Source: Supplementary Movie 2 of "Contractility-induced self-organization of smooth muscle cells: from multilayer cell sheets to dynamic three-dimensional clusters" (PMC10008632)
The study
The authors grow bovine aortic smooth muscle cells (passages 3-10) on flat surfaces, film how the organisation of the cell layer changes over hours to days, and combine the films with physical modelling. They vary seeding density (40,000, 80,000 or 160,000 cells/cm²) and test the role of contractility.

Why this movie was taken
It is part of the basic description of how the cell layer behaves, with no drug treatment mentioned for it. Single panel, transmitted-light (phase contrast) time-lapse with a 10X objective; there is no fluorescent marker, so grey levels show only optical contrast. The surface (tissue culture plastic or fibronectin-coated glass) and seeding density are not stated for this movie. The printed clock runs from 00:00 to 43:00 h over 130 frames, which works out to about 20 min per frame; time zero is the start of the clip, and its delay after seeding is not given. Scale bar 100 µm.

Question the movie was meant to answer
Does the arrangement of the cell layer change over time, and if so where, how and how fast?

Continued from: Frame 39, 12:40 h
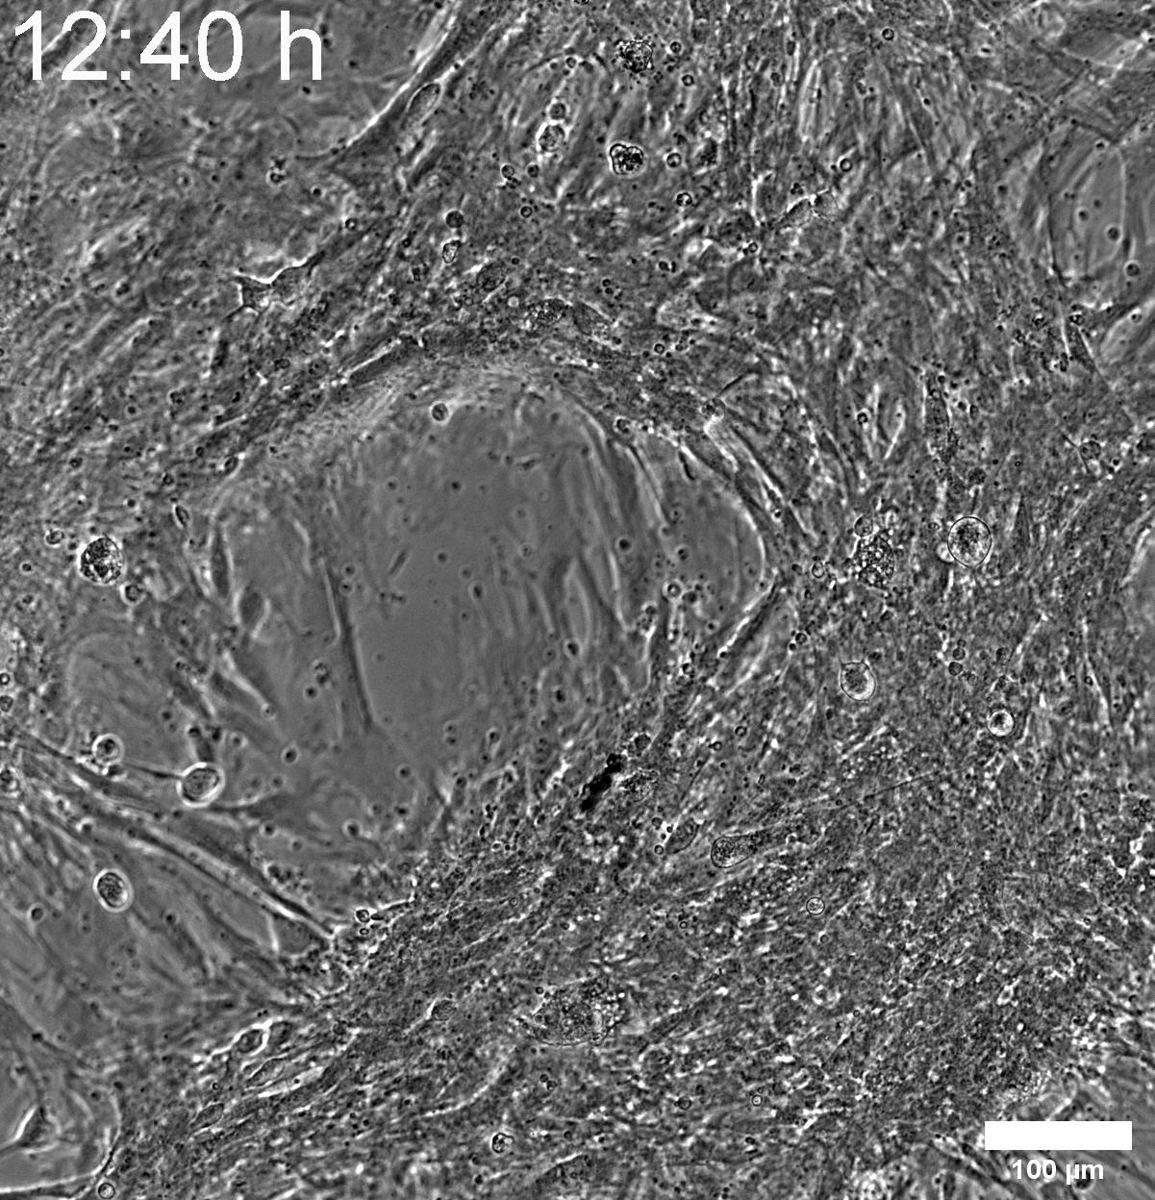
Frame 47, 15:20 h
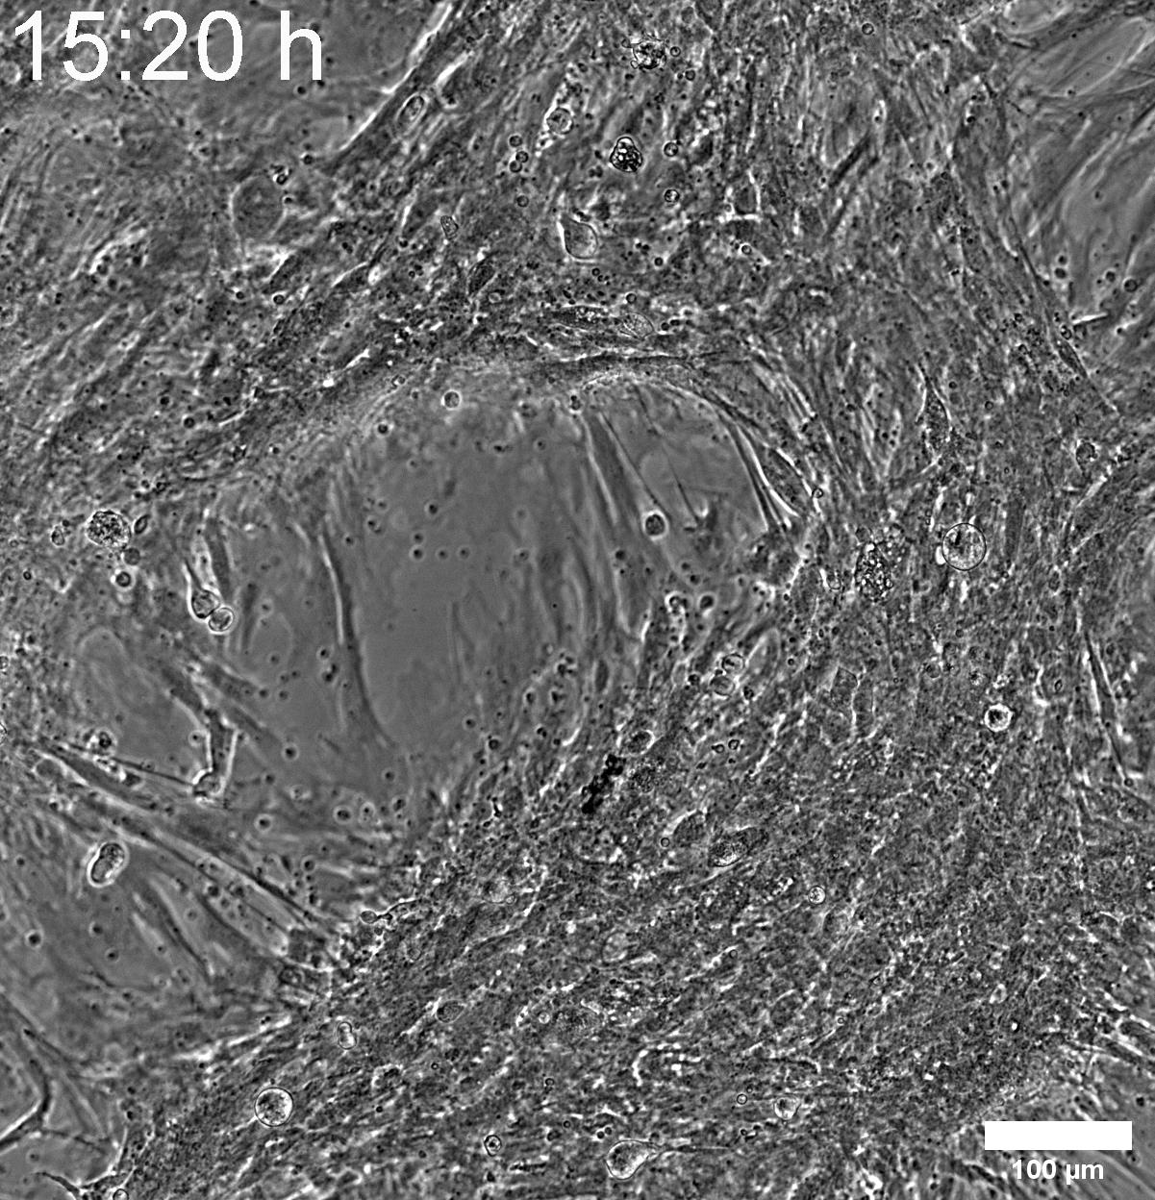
The contractile sheet repeats the thin-then-fail sequence at the same rim, again shifting the hole's edge outward. Until about 13:40 the margin barely moves. Its cells are then drawn into thin, parallel fibres by 14:00-14:20, and the tissue they spanned has cleared by 15:00, a local retreat of roughly 40 µm. A few taut cords remain at the outer corner, while a new smooth arc of aligned cells has formed behind them and is probably taking over their load.

The suspected second failure at the opposite margin is now convincing: most of its curved strands are lost around 14:00, leaving a clear area with a nearly straight edge. The tissue between the two openings is therefore losing width from both sides, perhaps raising its tension, although it remains intact.

The cord toward the side gap still holds. Proliferation goes on alongside the tearing: a round cell beside that cord is a pair by 14:00, another cell in the main hole rounds and is a pair by 15:20, and a third, in the crowded sheet, is a pair by 13:20. All three are probably divisions, but floor cells still do not refill the gap.

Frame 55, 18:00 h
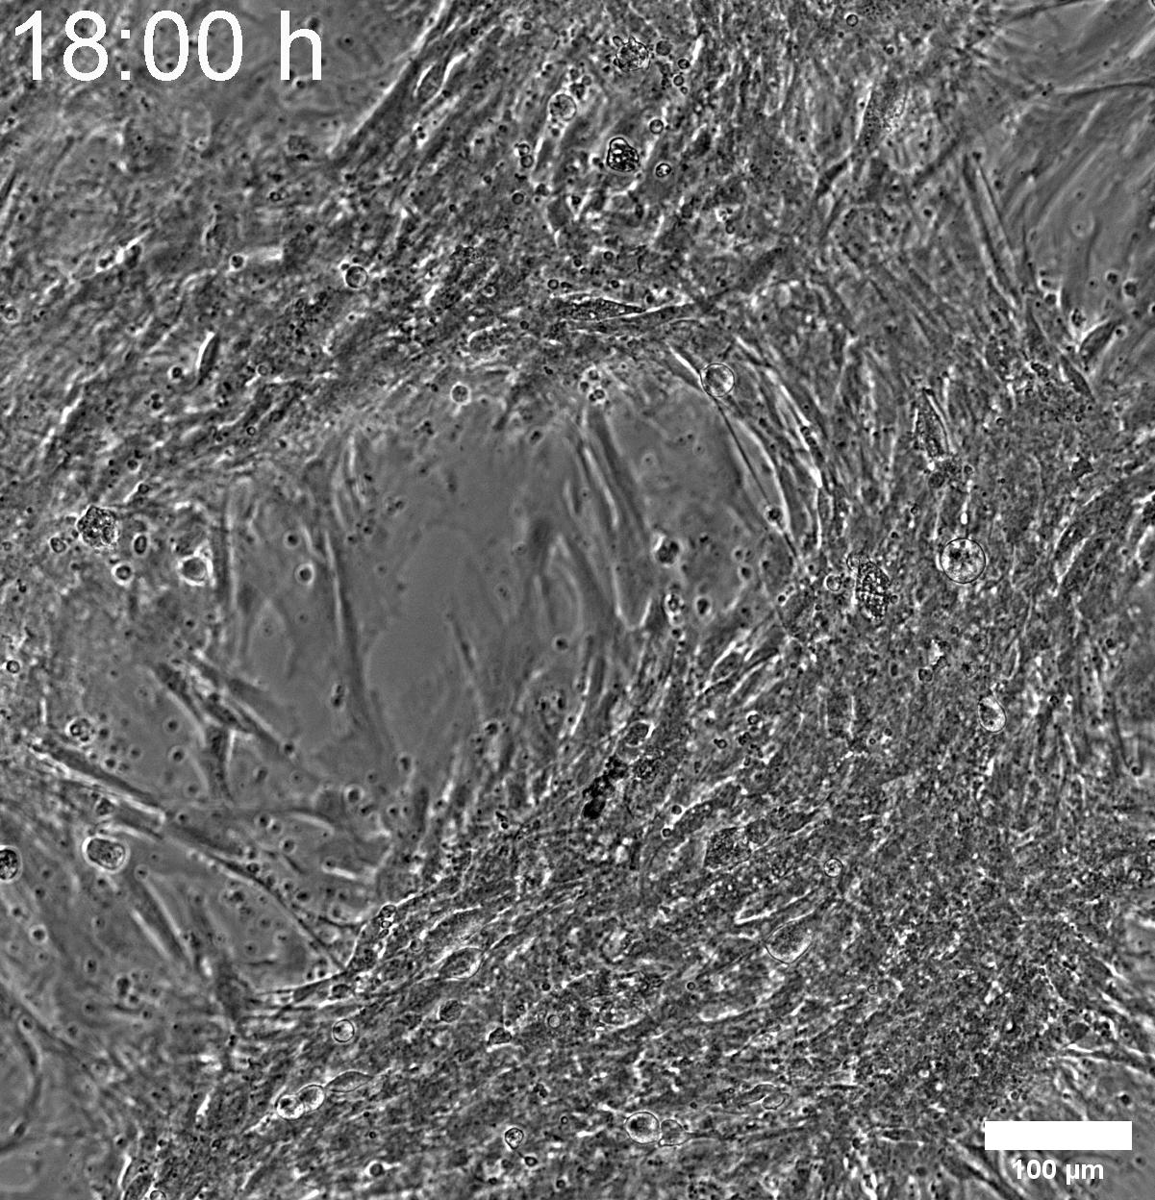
The contractile sheet is again separating its rim into strands, while the hole's outline moves little. The taut corner cords left from the last failure mostly disappear between 15:40 and 16:20. One elongated cell there rounds up by 15:40, and by 18:00 it has moved about 75 µm along the rim from where it lay at 15:20, trailing a thin thread to the corner. Its speed falls from roughly 40-55 µm/h in the first hour to about 15-20 µm/h. A decline like this is expected of recoil after a lower anchorage gives way, but the speed alone is too low to rule out active movement. A second rounded body beside it by 16:20 means mitotic rounding could have contributed. Behind it, the new arc splits into parallel, stretched cells with narrow gaps, the stage that preceded earlier failures.

At the opposite margin, tissue thins by 17:40-18:00, leaving long isolated cells. The bridge between the openings now looks stretched from both sides, but has not parted.

The cord toward the side gap still holds. Spindle-shaped floor cells are more distinct along the lower rim, though the hole stays largely open.

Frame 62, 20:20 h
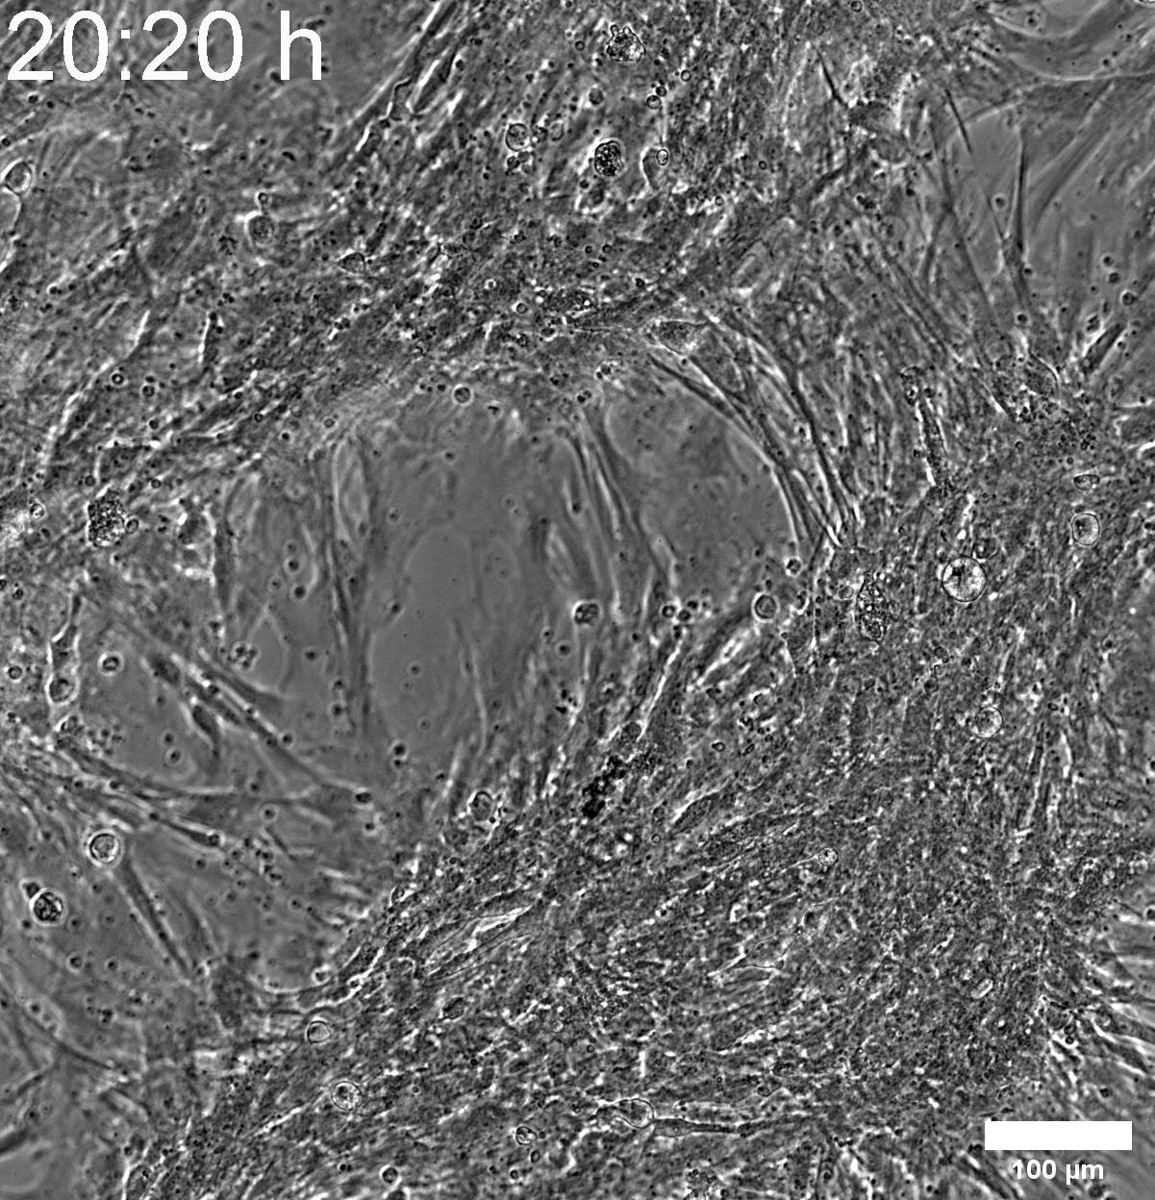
The contractile sheet is now stretching the bridge between the two openings into a band of taut, parallel cells, and this time the rim holds. Gaps open between the strands while the hole's edge keeps its smooth arc, and tissue at the strands' lower ends shifts about 10-15 µm away from the hole's upper rim. At the opposite margin the bridge loses a further 25-35 µm or so, leaving isolated spindle cells in the clearing, so fewer cells probably share the load.

The recoiled cell's thread persists to 19:20 and is gone by 19:40. Its body then flattens against the upper rim as a single cell, which favours lost anchorage over mitotic rounding.

The cord toward the side gap finally gives way: by 20:20 it no longer reaches the lower rim, and a shorter piece remains near its other end. The main hole and side gap are now separated only by scattered floor-attached cells. Those cells stay spread, but do not close the gap.

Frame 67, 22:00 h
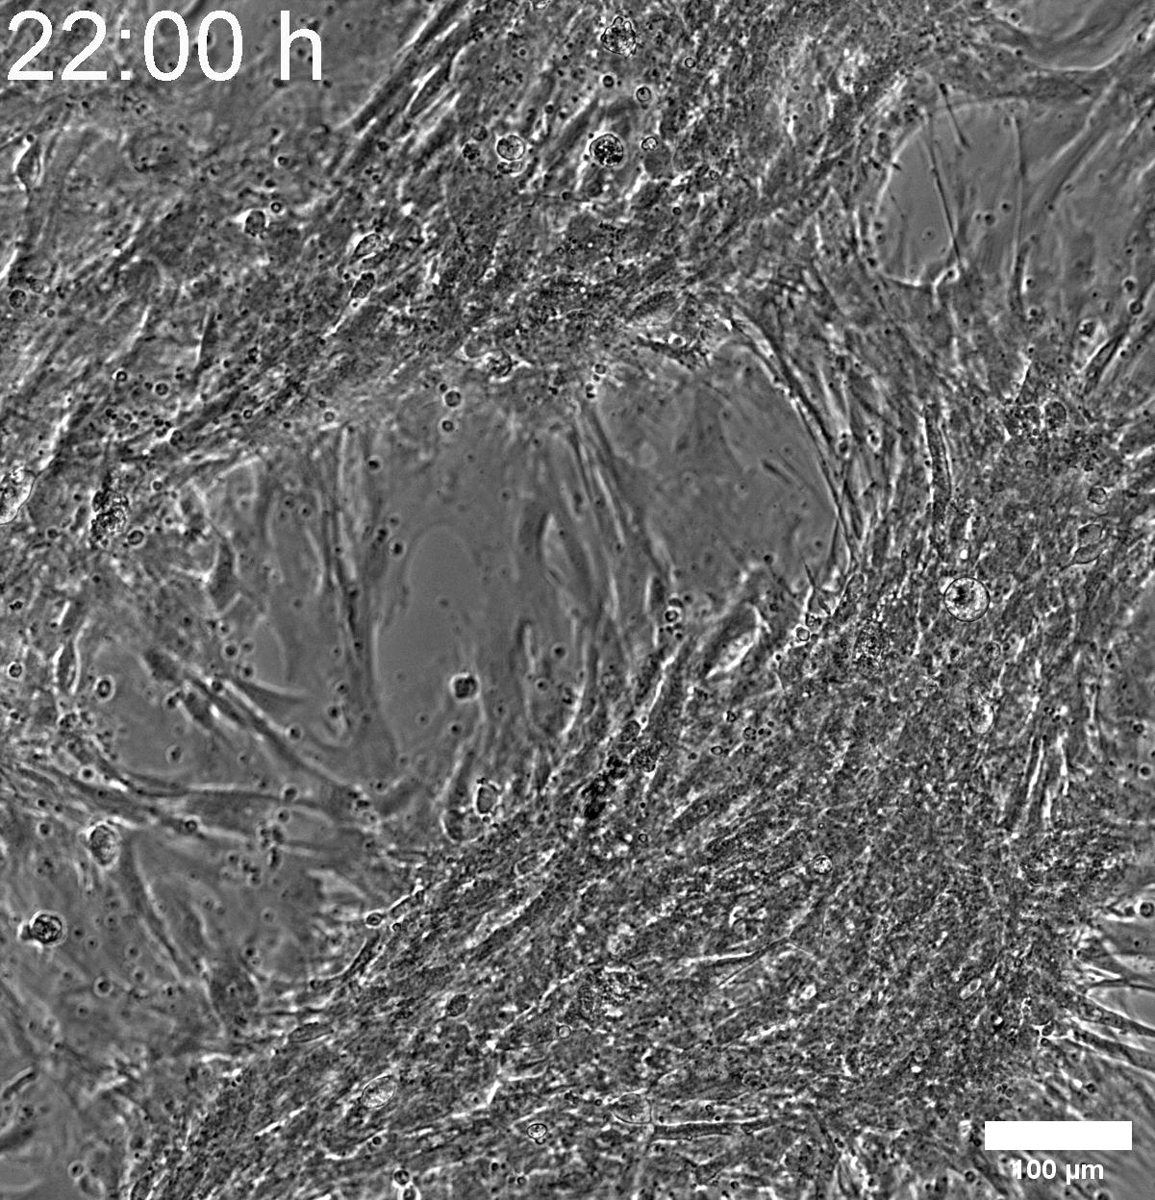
The bridge between the two openings now loses cells on both faces, so the rim I described as holding had only been delayed in failing. Gaps widen behind the innermost strands by 21:00, and these strands are gone from the edge by 21:20. The next thick strand still spans from the upper rim at 21:20. By 21:40 its lower end has retreated roughly 80 µm and its body is bunched against the upper rim, fitting elastic recoil after loss of its lower anchorage. A pointed remnant stays at the lower rim, and a short, thin spindle remains on the floor. The hole's edge has moved outward by about 30 µm.

On the opposite face, thinned tissue clears between 21:20 and 21:40, leaving a smooth, rounded edge that is sharply defined by 22:00. The bridge is now about 100 µm wide at its narrowest, and its remaining aligned cells probably each bear more tension, but it has not parted.

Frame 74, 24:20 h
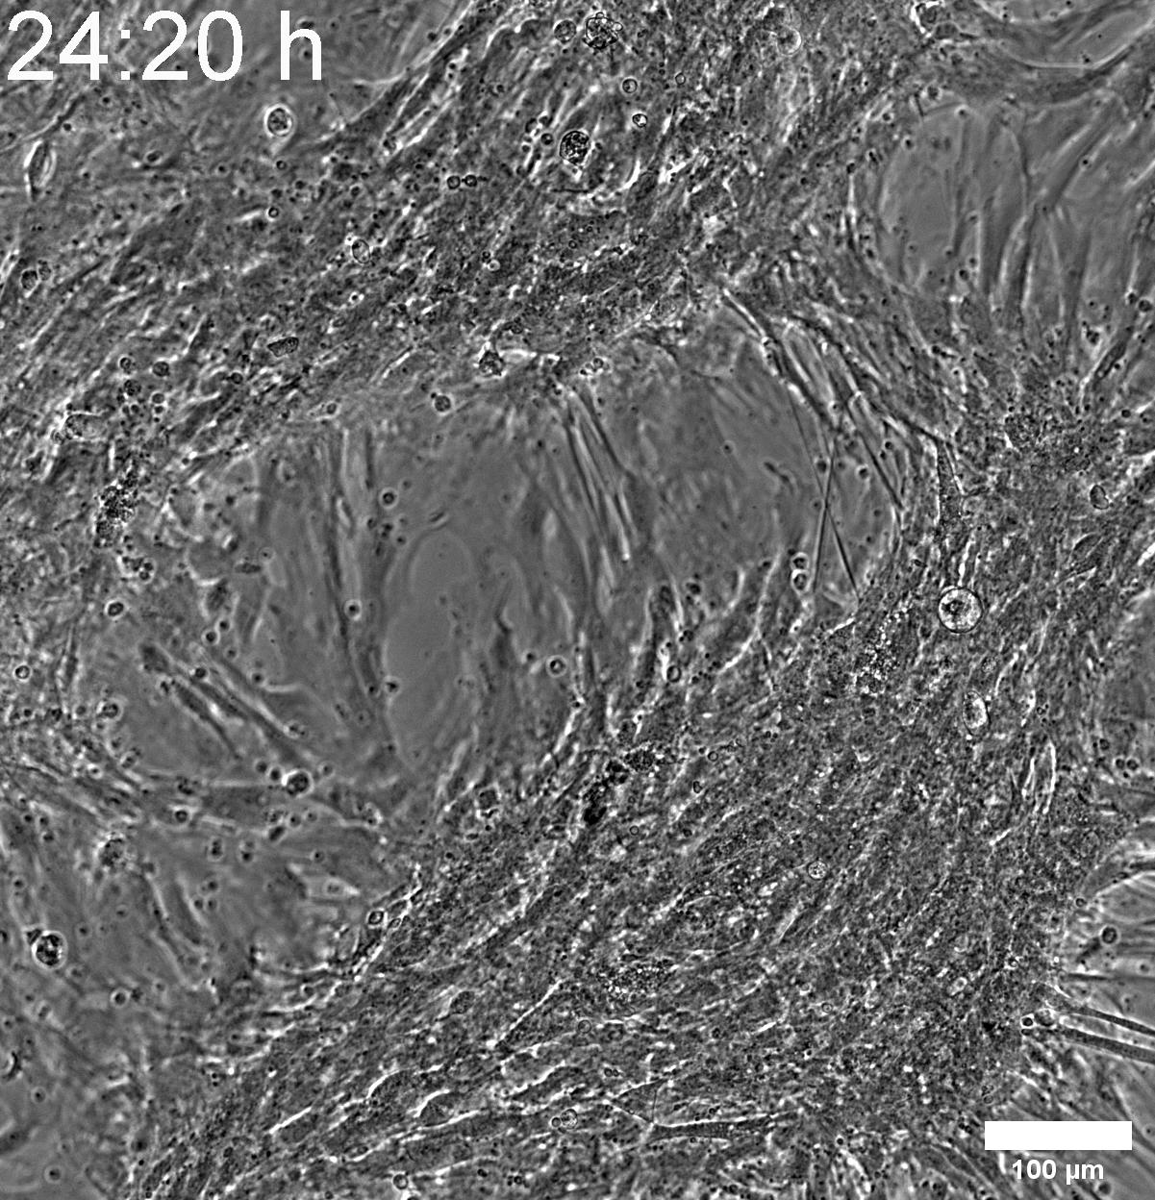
The contractile sheet keeps peeling cells off the bridge, but now by slow separation rather than sudden recoil. At the innermost face, the strands pull into thin fibres by 22:40. By 23:20 two straight, crossed threads span a newly cleared pocket, with a smooth arc of aligned cells behind it. The margin has moved outward by about 35 µm by 24:20, mostly in the first 80 min. The threads are still attached, so they are probably tethers left by cells whose load has largely passed to the arc. Higher up, the strands separate but stay anchored, and the bridge has not parted.

The opposite face barely retreats: its sharp, rounded edge softens, a long thread across the clearing disappears, and spread cells are more evident there. Those cells may be flattening and adhering.

At the lower outer margin, the sheet also withdraws by roughly 30 µm, leaving thick, straight cords across a gap, so tension is probably exceeding anchorage at a third site.

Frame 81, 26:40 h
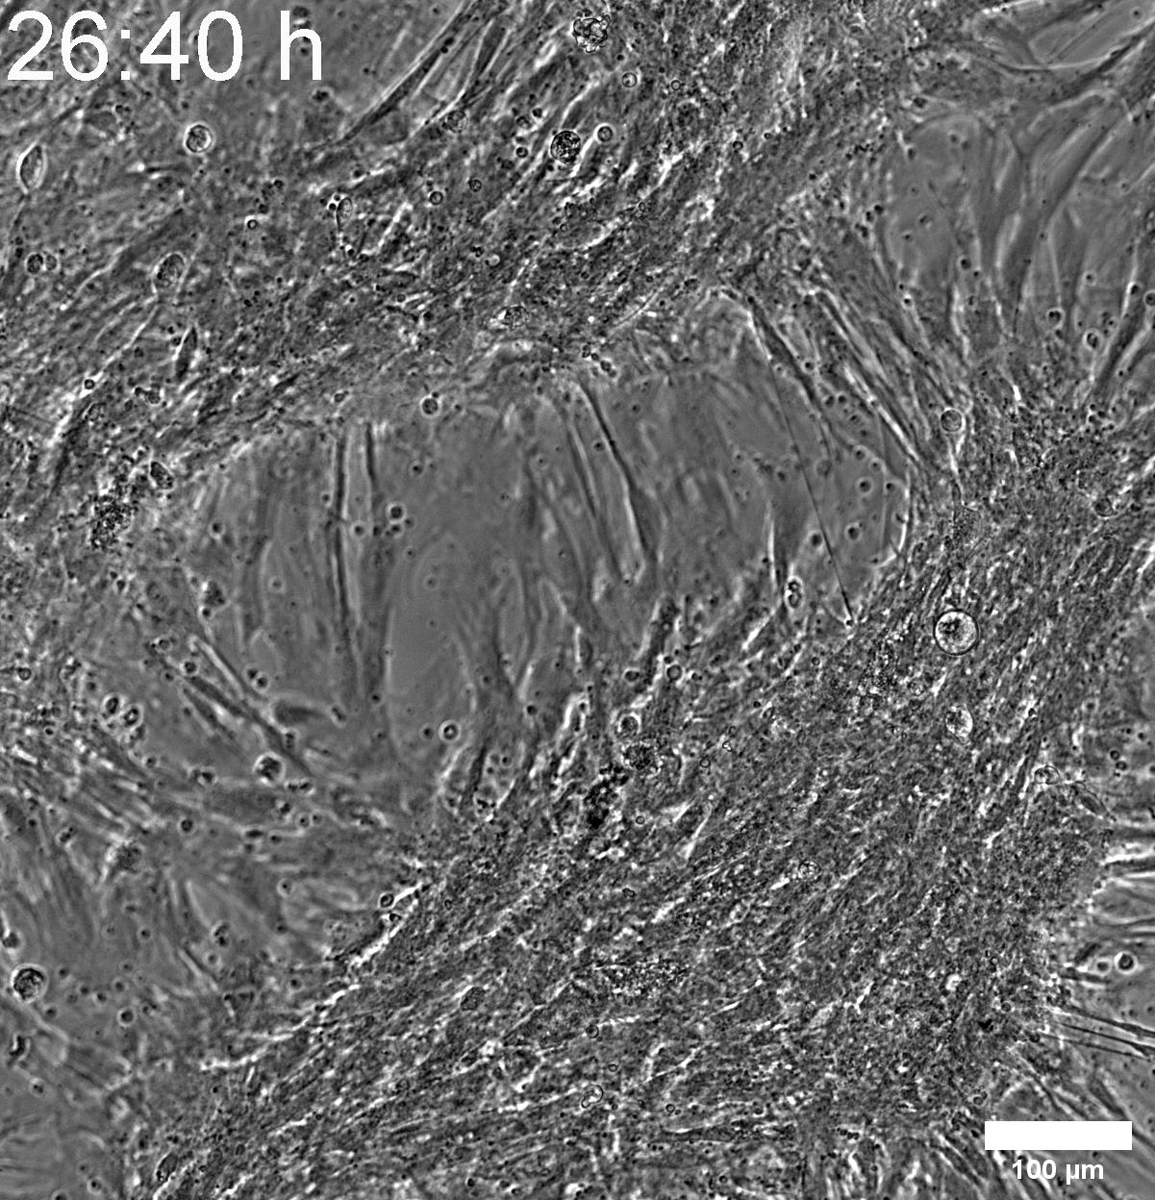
The contractile sheet is close to balance again: its bridge keeps separating into strands, but adhesion holds and nothing recoils suddenly. The inner face moves outward by only about 10 µm, and clear gaps widen between the taut strands higher up, which stay attached at both ends. One of the two crossed threads disappears with no obvious jump of the margin, supporting the idea that these tethers carried little load. The other remains straight across the pocket.

On the opposite face, the once-sharp edge softens further as tapered cells become more evident across the clearing. This supports my guess that cells there are flattening and adhering, although spreading cannot be told from migration. Floor cells in the main hole also look more extended, one pair lengthening by roughly 15 µm, so individual cells are partly recolonising exposed surface without restoring the thick sheet.

At the upper outer margin, denser tissue is resolving into slender, separated cords, possibly the first stage of another local failure.

